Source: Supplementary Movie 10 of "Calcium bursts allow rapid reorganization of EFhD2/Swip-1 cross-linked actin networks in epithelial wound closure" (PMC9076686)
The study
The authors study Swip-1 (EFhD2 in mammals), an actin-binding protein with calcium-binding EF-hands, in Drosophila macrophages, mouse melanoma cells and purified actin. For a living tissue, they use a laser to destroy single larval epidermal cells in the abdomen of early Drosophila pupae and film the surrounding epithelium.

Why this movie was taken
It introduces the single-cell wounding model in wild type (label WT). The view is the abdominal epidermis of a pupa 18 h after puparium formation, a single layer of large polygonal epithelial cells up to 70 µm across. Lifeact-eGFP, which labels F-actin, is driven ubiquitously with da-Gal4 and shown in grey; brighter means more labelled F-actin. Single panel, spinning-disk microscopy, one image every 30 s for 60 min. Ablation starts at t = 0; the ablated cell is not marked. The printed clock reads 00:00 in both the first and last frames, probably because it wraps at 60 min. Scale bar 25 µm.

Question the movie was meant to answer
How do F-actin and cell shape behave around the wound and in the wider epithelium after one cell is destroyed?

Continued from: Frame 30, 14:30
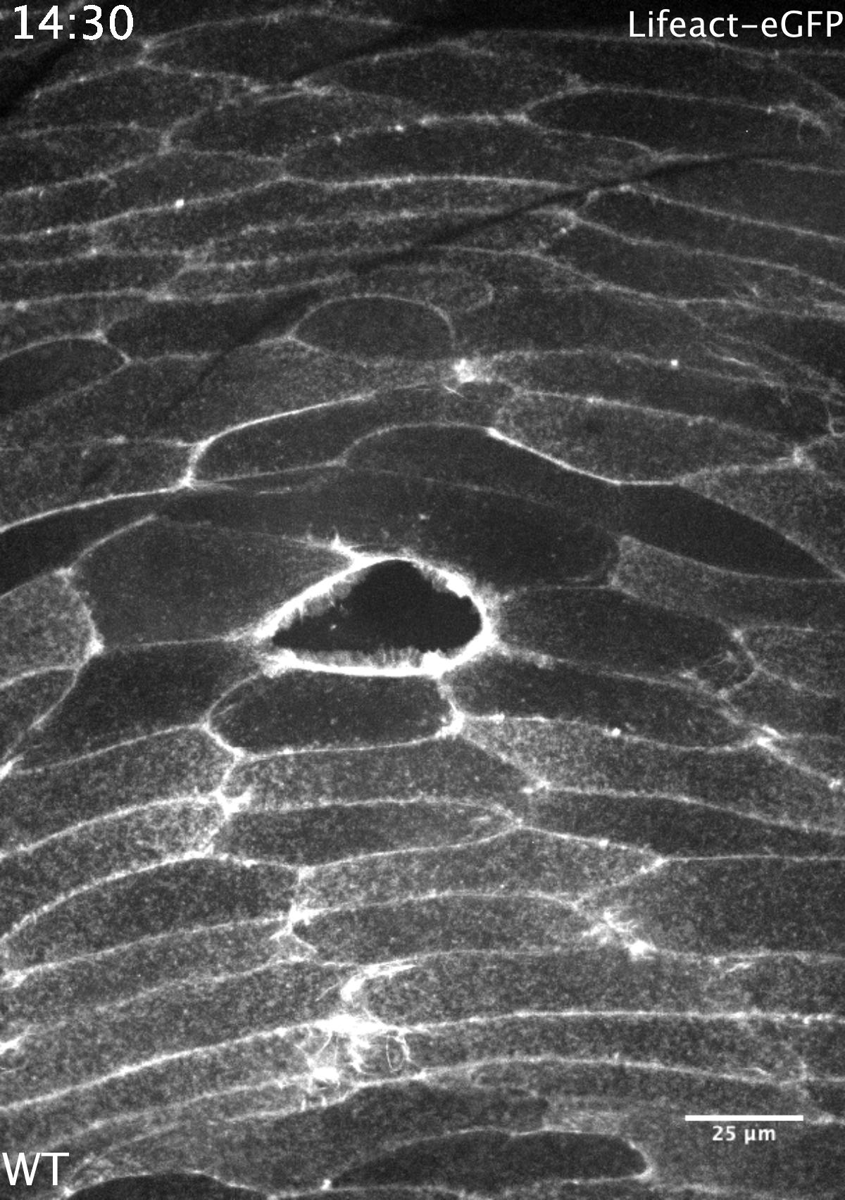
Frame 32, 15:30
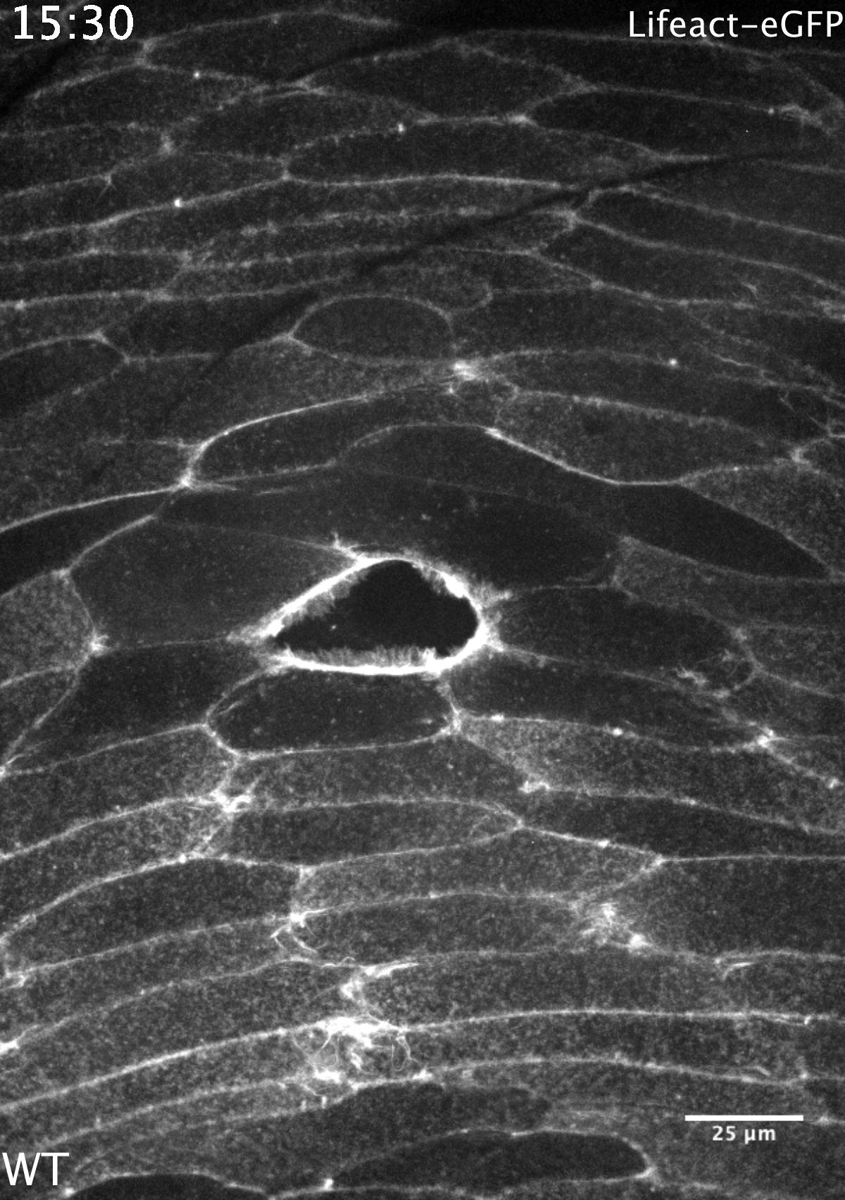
The neighbours keep the cable and protrusions running together, and closure remains slow. The F-actin band stays continuous, the lower neighbour keeps its ribbed fringe, and the upper-left margin keeps a frayed one. The two ends of the gap creep in by at most about 1 µm each, while the upper and lower margins hardly move. This continues the slow narrowing, but the step is too small to say whether contraction or protrusion drives it.

The knot where the lower and right cells meet becomes less bulky, so that junction is probably being remodelled rather than acting as a fixed anchor. The lower neighbour's side borders weaken further, with short streaks just inside them that could be actin bundles leaving the cortex. Because Lifeact dims modestly across much of the sheet, bleaching or focus may exaggerate this loss. The distant branched clusters reshape fine processes in place, showing no recruitment to the wound.

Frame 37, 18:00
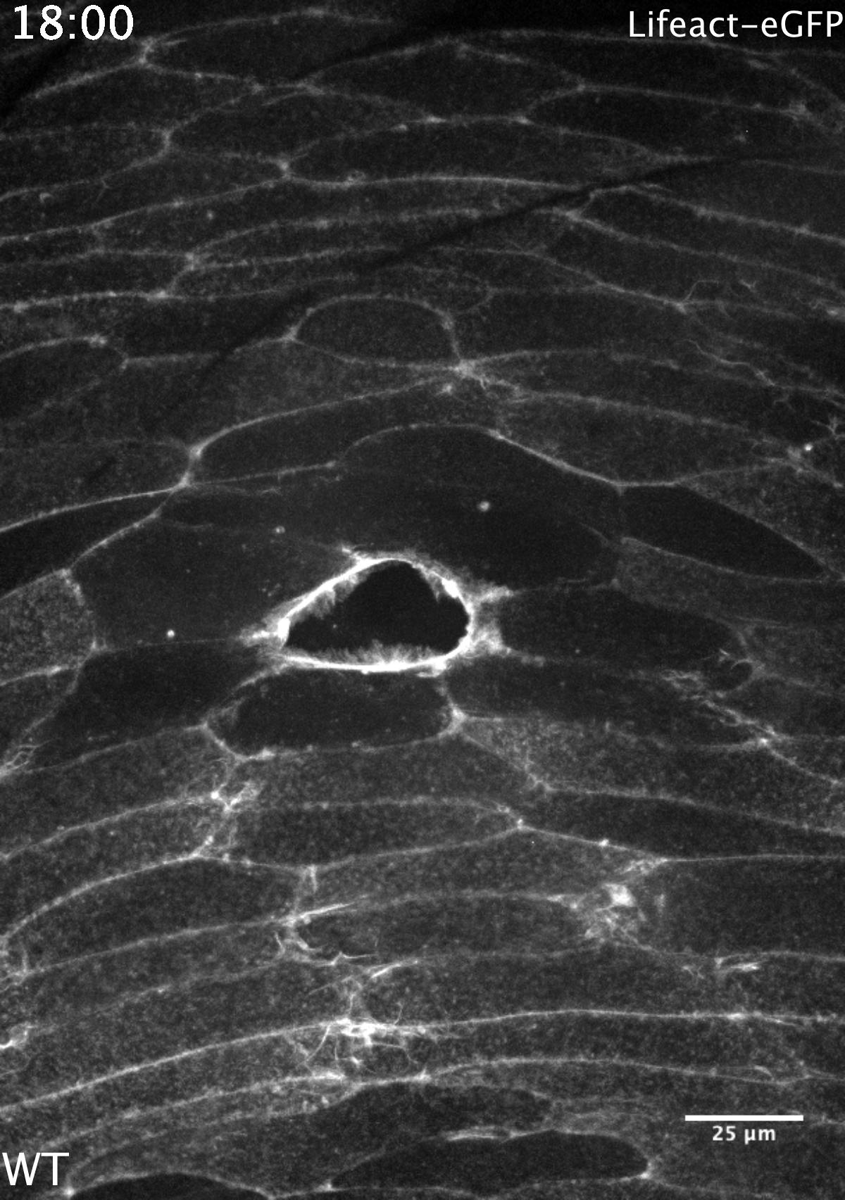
The cable-bearing neighbours are now closing the gap faster along its long axis. Its left and right ends each move in about 2-3 µm in 2.5 minutes, while the lower margin rises by 1 µm at most and the upper one stays put. The thick F-actin band leads this advance at both ends and leaves streaked, F-actin-rich wedges behind it, most clearly in the cells at the right end. A contracting cable could stretch the cortex and junctions there in this way, although basal protrusions or newly assembled bundles could look similar. This strengthens the case for contraction, probably driven by myosin.

Protrusion continues alongside it: the upper-left neighbour's ribbed fringe broadens, while the lower neighbour keeps its short comb of spikes.

Several rows away, the sheet keeps its cell arrangement, so the deformation remains local. The branched clusters there spread finer processes without migrating toward the wound, while cell speckle and some borders fade; a slightly deeper focus may contribute to both.

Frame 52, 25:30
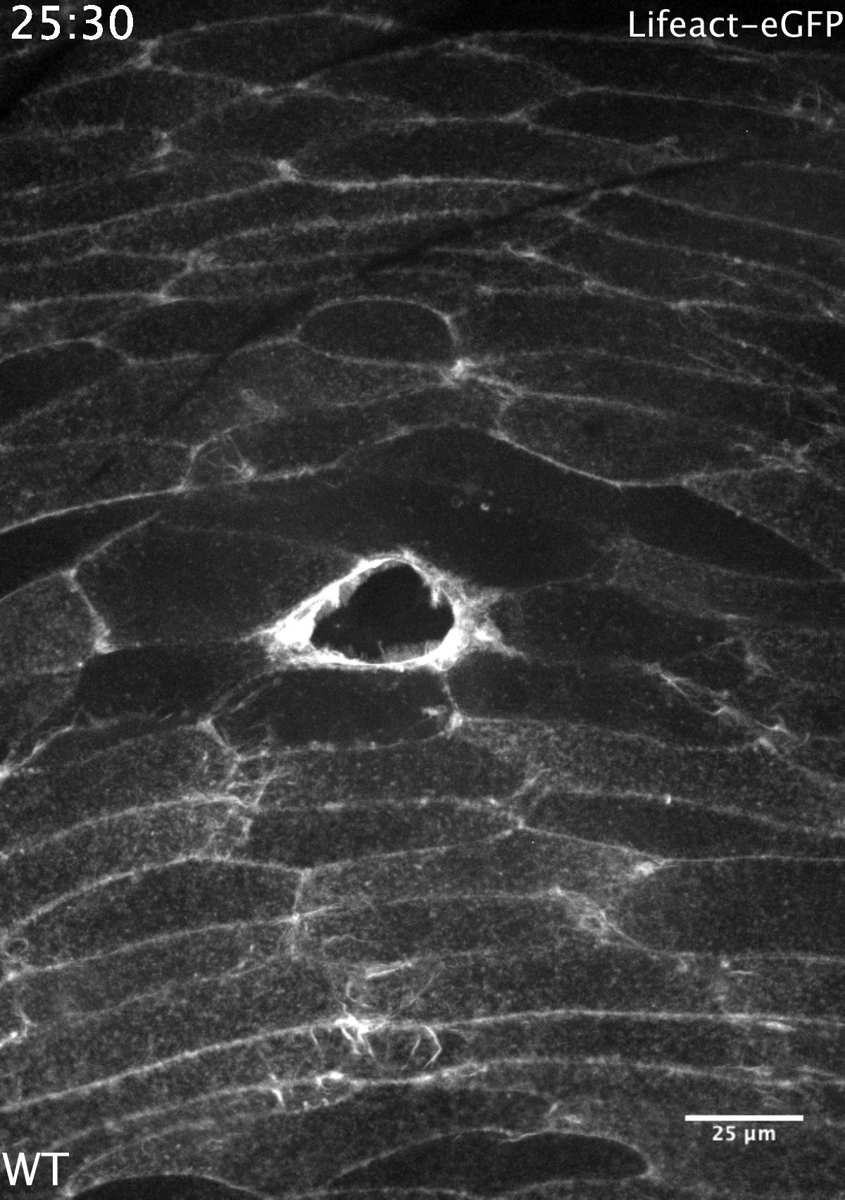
The cells bordering the wound keep shortening the gap from its two ends, but the faster closure I described at 18:00 has not been sustained. The left end advances about 5-6 µm and the right about 3 µm in 7.5 minutes, while the upper and lower margins stay nearly fixed. At both ends the actin band spreads into thick, streaked wedges: the inner edge moves in while the outer tips stay near their old positions. The front cells are therefore probably building a broad contractile or protrusive network, not just tightening a thin cable. Lifeact cannot separate these, so my case for contraction needs tempering. Ragged fringes and spikes still line the gap.

Well inside the upper neighbour, small F-actin rings about 3 µm wide appear at 21:30 and again at 23:30, with compact bright spots in between, and from 22:00 a faint arc almost 9 µm long stands just outside the right end of the rim. These are probably actin-coated vesicles or vacuoles, although the arc could be a membrane ruffle. The lower neighbour shows actin tufts at its side vertices, and thin filaments emerge near more distant vertices, also above the wound, so routine remodelling is as plausible as wound tension. The branched clusters farther below show no sustained movement into the wound.

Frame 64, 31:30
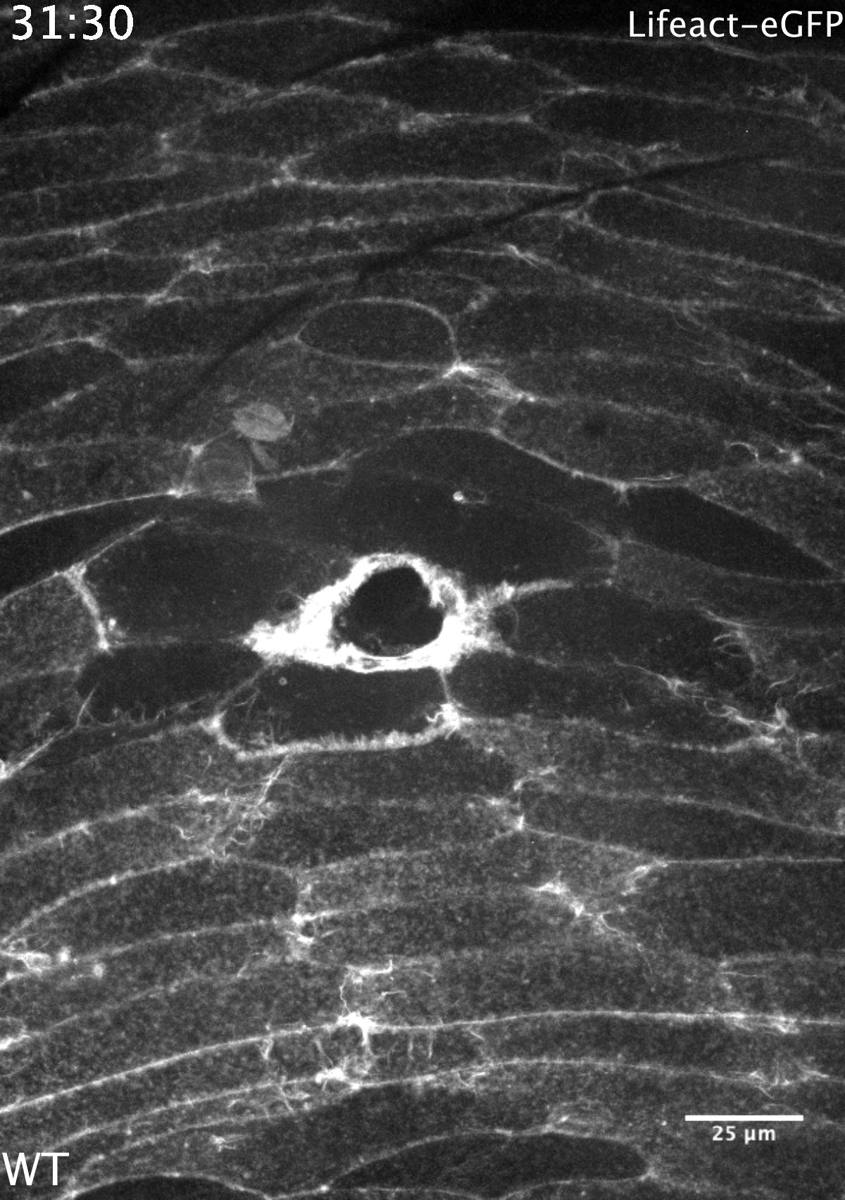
The wound-edge cells are converting their rim into a broad F-actin network while closing the gap from its ends. The left inner edge advances about 4 µm and the right about 2 µm, with about 1 µm gained below and none above, so the opening becomes rounder. The left wedge roughly doubles in depth and its outer tip also spreads a few micrometres away from the wound. That outward spread requires new assembly or actin flow, not just tightening, though contraction may still contribute.

The lower neighbour's rear border changes sharply. From about 28:00, patches at its left vertex and along the border grow and join into a thick, spiked band. The spikes point toward the wound, so this may be the second-row cell protruding beneath its neighbour, or the neighbour reinforcing its own cortex. The reinforcement I called transient can therefore recur. An actin-rich border also extends outward from the right wedge, while cell arrangement farther away stays intact.

In the upper neighbour, rings up to about 4 µm wide become clear at 28:00, form touching pairs and dim or compact by 31:30, so actin coats are turning over there. Above the wound, a smooth oval body about 13 µm long comes into view by 29:00; it could be a nucleus or a macrophage under the sheet.

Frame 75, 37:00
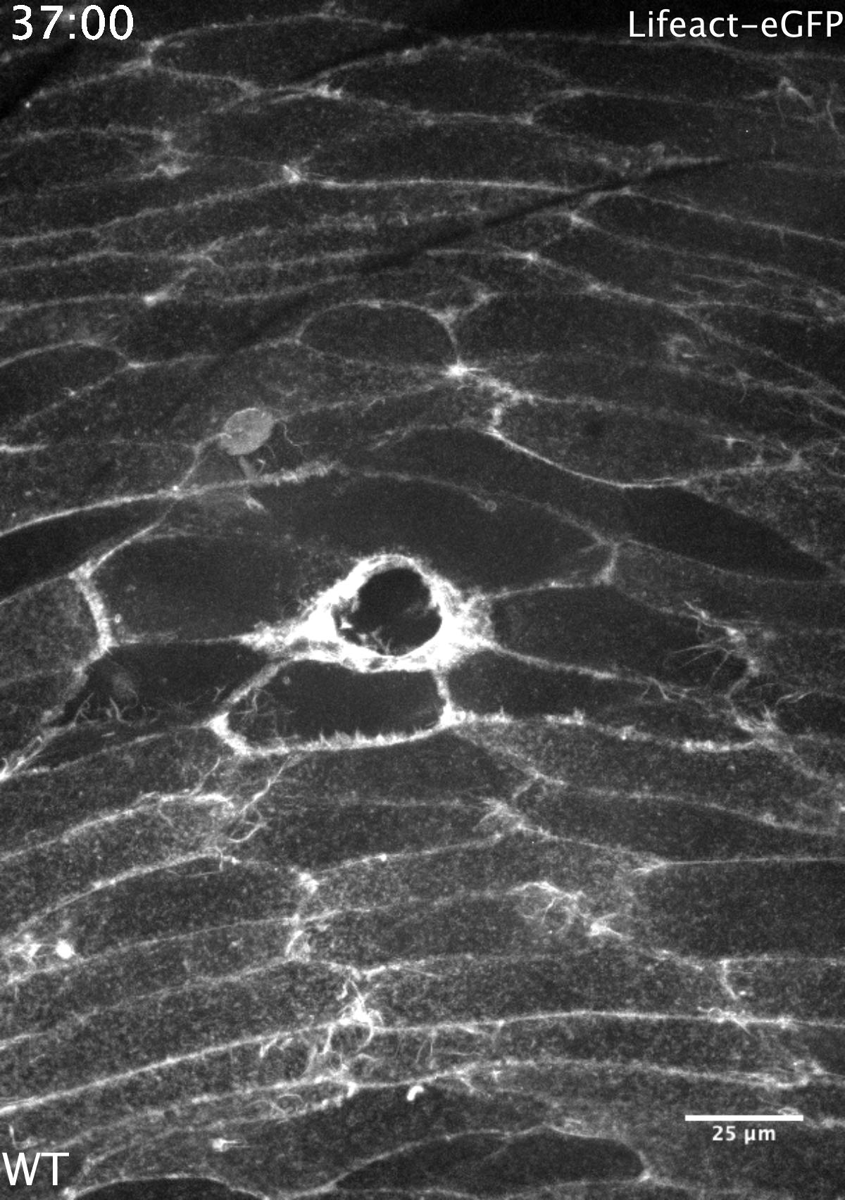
The wound-edge cells are consolidating their actin rather than advancing. The gap stays 21-23 µm long and nearly round, so the end-led closure has stalled. The left wedge loses much of its bulk from about 34:00: its outer part thins to a streaked tail while dense F-actin remains beside the gap. Net disassembly or inward flow could do this, and it shows that the outward spread was temporary. Fine protrusions still project from the lower-left margin.

F-actin rises instead along the lower neighbour's side borders, joining the rim to its still-thick, spiked rear border and enclosing almost the whole cell. The line continues along the next border to the right. This selective gain, as the wedge fades, suggests reinforcement of load-bearing cortex, though tension is not measured.

In the dim upper neighbour, the rings that have been coming and going tighten into a bright cluster by 32:30, which collapses by 35:00. These are probably actin-coated vesicles or vacuoles. Part of that cell's far border also thickens into a bristled edge.

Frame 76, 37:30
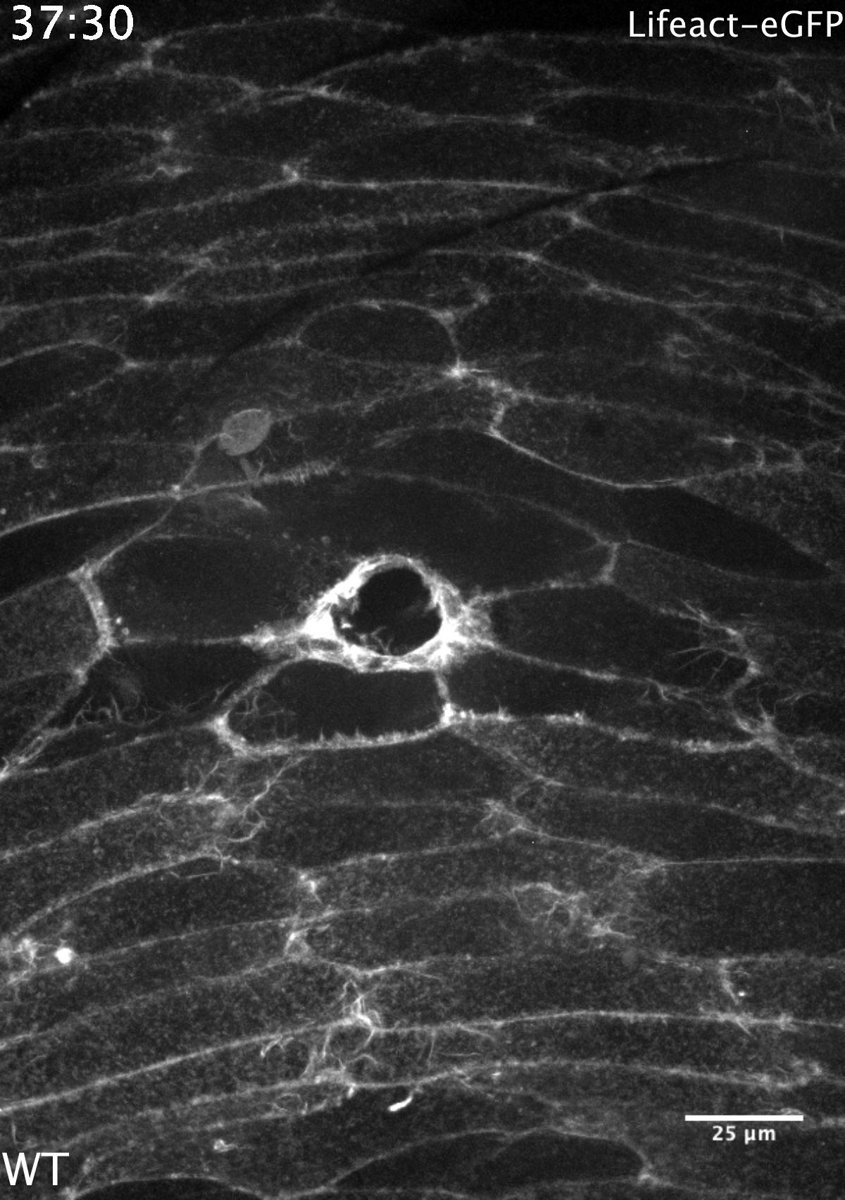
The wound-edge cells hold their position over these 30 seconds, so the stall in closure continues. The gap keeps its size and nearly round outline, and the same few protrusions still reach in from its lower-left margin. Lifeact dims across the whole sheet at once, near and far from the wound, so a focus or illumination change explains this better than actin disassembly. The actin enclosing the lower neighbour therefore gives no sign of selective loss, and many spikes on its rear border stay in place, so they are not collapsing within half a minute.

With less glare, the lower rim appears as interlaced strands with small openings, supporting a broad network rather than a single tight cable. The distant branched clusters reshape their fine processes without moving toward the wound. Near the bottom, a compact bright body elongates, perhaps a small motile cell or fragment.

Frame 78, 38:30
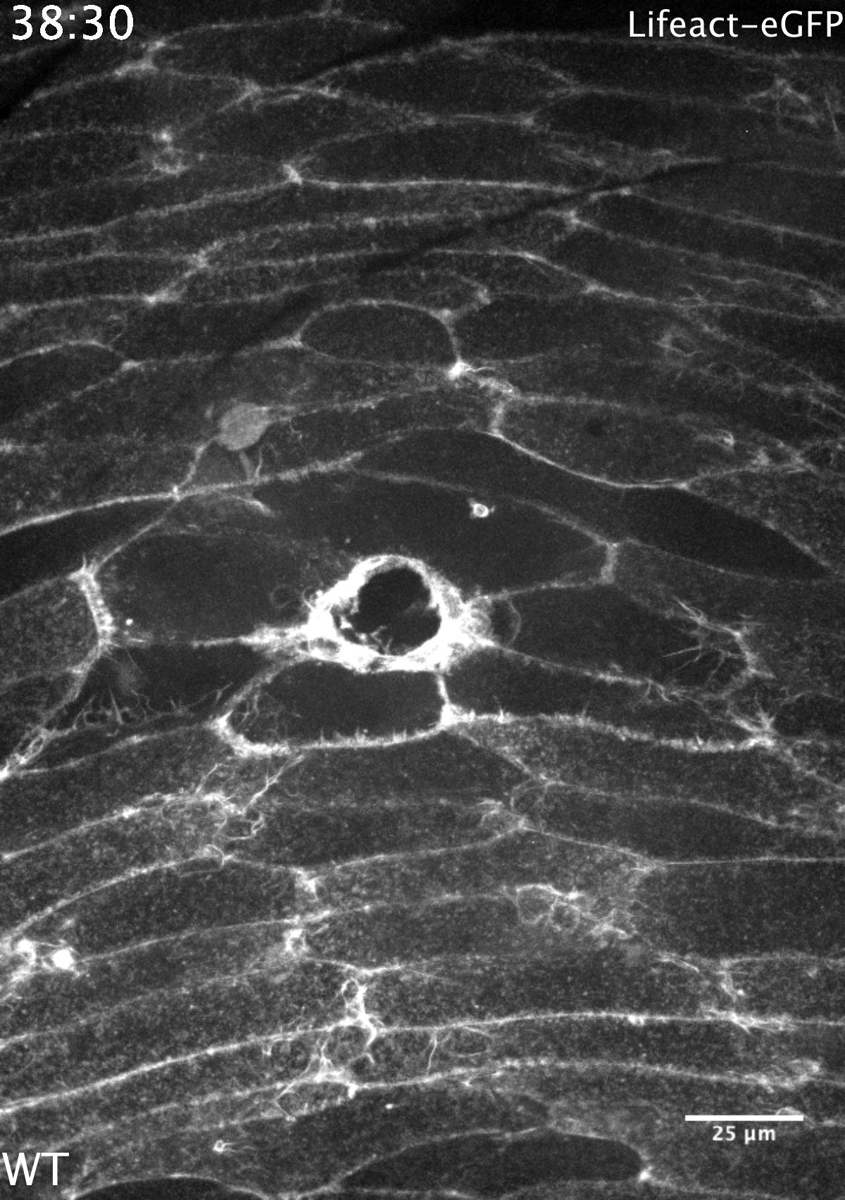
The wound-edge cells still are not closing the gap: its nearly round outline holds, with only slightly more ragged protrusion at the lower-left margin. Lifeact brightens across the whole sheet, reversing the earlier dip. This supports my reading of that dip as an optical change and means the brighter rim is not evidence of new actin assembly.

The upper neighbour does make something new. A small F-actin ring, about 3-4 µm wide, appears well away from the rim by 38:00 and is brighter and more compact by 38:30. It is probably an actin-coated vesicle or vacuole, like the earlier rings and cluster there, so this activity recurs in that dim cell; membrane retrieval after damage is one possible role. The faint, wide arc just outside the right end of the rim, hardly visible at 37:00, also returns, so the same large vacuole or membrane ruffle may be gaining its coat again. A first faint ring shows beside the left wedge.

The lower neighbour keeps its spiked rear border. Near the bottom, the compact body shrinks almost to nothing, probably by leaving the focal plane.

